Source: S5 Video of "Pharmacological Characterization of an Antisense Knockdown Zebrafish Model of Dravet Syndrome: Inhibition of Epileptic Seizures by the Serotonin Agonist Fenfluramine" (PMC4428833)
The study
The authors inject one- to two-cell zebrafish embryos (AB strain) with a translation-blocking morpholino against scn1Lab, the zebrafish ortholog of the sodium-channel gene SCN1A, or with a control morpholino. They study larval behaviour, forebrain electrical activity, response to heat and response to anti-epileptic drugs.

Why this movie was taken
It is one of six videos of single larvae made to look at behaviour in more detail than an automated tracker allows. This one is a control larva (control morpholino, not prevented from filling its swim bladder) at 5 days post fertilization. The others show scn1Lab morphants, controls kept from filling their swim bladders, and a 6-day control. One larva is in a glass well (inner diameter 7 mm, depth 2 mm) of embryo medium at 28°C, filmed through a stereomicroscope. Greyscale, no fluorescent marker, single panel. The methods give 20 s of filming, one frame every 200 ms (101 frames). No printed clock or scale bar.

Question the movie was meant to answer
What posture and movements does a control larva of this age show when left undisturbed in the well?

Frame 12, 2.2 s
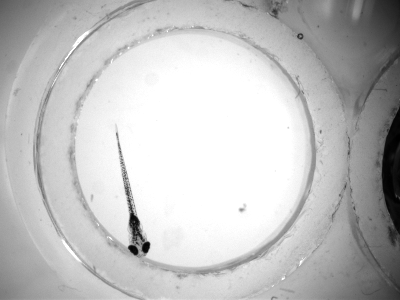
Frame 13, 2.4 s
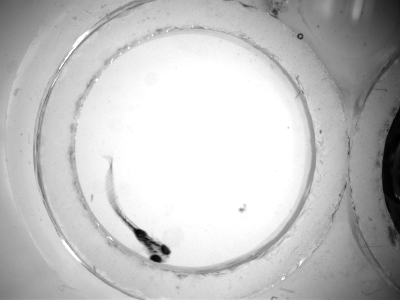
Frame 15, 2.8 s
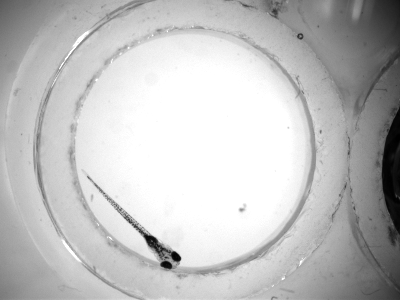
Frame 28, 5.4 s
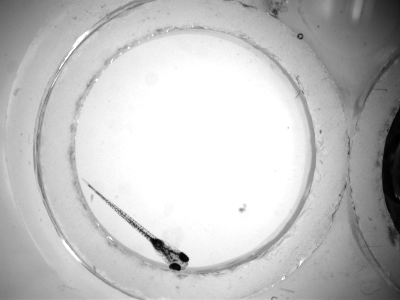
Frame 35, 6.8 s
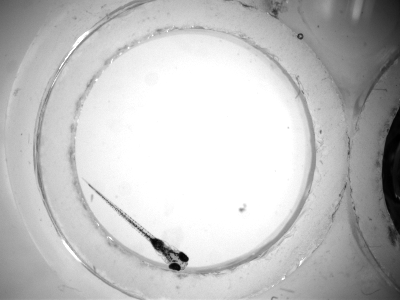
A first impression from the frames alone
A control larva converges its eyes four times in 20 s with no visible prey. Seen: the angle between the long axes of the eyes rises from about 20-35° to about 45-65° at about 1.4-2.2, 13.4-14.8, 15.6-16.8 and 18.4-19.0 s, and stays high for about 0.8-1.4 s each time. Known: in larval zebrafish high vergence marks hunting, and spontaneous convergence is rare, at least in tethered larvae. Inference: something near the wall is treated as prey-like, for example a speck, an optical edge or the larva's own reflection. Alternatively, snout contact with the wall may itself drive the eyes. The background mentions posture and movement only, so eye state is an extra readout that could be compared with the scn1Lab morphants.

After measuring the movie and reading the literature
Control fish larva makes hunting-like eye movements
With no prey visible, one normal five-day-old zebrafish larva at the edge of its well turned its eyes inward four times in 20 seconds, twice together with a bent tail and a turn toward the wall resembling the start of a hunt.

Larval zebrafish normally look sideways. When a hunt begins, both eyes swing toward the nose and stay there until the strike or until the hunt is dropped. The first reader saw this four times in a control larva with no prey in view.

What triggers the movement cannot be tested in this film. That it happens is clear. I fitted both eyes in every frame. The angle between them has two levels: 57.1±6.7° in frames 8-12, 68-75, 79-85 and 93-96, and 28.8±3.7° elsewhere, without overlap and at three thresholds. Eye outline does not change, so head tilt does not explain it. All four claimed episodes are confirmed, in one larva.

Their structure partly matches short, abandoned hunts. Three of four begin in a frame with a swim bout and all four end in one. In two of four the larva turns its head toward the wall, by 13° and 28°, with the far part of the tail bent like a J-turn. The other two lack such a turn, and six other small movements bring no convergence. No strike occurs, and five frames per second cannot prove a J-turn.

Wall contact alone is not enough: the eyes stay diverged at the wall through almost 11 s, and at similar depth just after episodes 2 and 4. Yet in the high state the head is about 2 px deeper and some 10° more head-on, so the wall may contribute. I found no speck near the snout, but small ones would be missed at 30 µm per pixel. Reflection stays possible and untested.

One of five other movies clearly repeats it: the inflated 6-day control S6, with a higher baseline and one gradual rise. The two controls without swim bladders never exceed 28° and 23°. Morphants could not be measured reliably; four S1 frames read 38-45°. I draw no conclusion about swim bladder or scn1Lab.

The source passages use S5 and S6 only as controls without posture defects; Figs 1 and 2 show stills and total movement.

The phenomenon is known. The nearest paper opened, PMC7561354, counted spontaneous convergence in prey-free dishes with a 45° criterion; PMC7618497 calls it low-rate; PMC6783268 reports tail coupling. What is left is a count: four in 20 s, against a mean of about 3.6 per apparently 10-min recording elsewhere. One clip cannot establish a rate. The practical lesson is modest: seizure-scoring films carry eye data that can help tell hunting-like bouts from abnormal ones.

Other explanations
1. Wall contact or wall view drives the eyes (about 15%). For: every episode is at the wall; in the high state the snout is deeper (median offset -6.7 versus -4.5 px) and heading is closer to the wall normal (mean 37° versus 47°). Against: low vergence at similar depth and angle in frames 76-78 and 97-101, low vergence at the wall in nearly all of frames 13-67, and no depth change at onset 1 (-4.4 to -4.2 px). Not sufficient; whether necessary is untestable because the larva never stays off the wall.
2. Head tilt or segmentation artefact (under 3%). Against: eye outline unchanged, three thresholds agree, visible by eye.
3. Ordinary gaze shifts (under 5%). Against: resolved separately with nearly constant sum.
4. Speck versus reflection versus internal trigger: not separable.
5. Seizure sign: very unlikely in a control larva (inference), and the other inflated control shows the state too.

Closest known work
Nearest: PMC7561354 (opened). 7 dpf larvae filmed singly for 10 min without prey in filtered medium; persistent vergence of at least 45° counts as a hunt event; eye-vergence "may also occur spontaneously in the absence of prey"; modelled spontaneous rate about 3.5-3.8 (apparently per 10-min recording). Same: spontaneous convergence in an empty dish, and all four episodes here meet 45°. Differs: older larvae, 35 mm dish, central imaging region. Left as new: only the higher count in one 20 s clip at a glass wall.
PMC7618497 (opened): convergent saccades occur "spontaneously" at a low rate; divergent saccades end aborted hunts.
PMC6783268 (opened): spontaneous and evoked convergences, 91.6% paired with tail movement; J-turn-like bouts evoked by optogenetics without prey. Tethered larvae.
Seen in search only, not opened: PMC6557330, PMC4386024, PMC5555352 (scn1lab behaviour).

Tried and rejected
Tilt or segmentation artefact: rejected. Visible speck at the snout: none in background-subtracted crops or 11 sampled whole-well frames, except an unexplored frame-1 fragment. Wall contact as sufficient cause: rejected, but a depth and angle difference remains. Morphant comparison: abandoned, dark heads defeat segmentation. Swim-bladder contrast (2 of 2 inflated against 0 of 2 non-inflated controls): dropped as a claim, one animal each, confounded by activity and place. A check returned nothing and was replaced by checks. Search for mirror- or wall-driven convergence: no match.

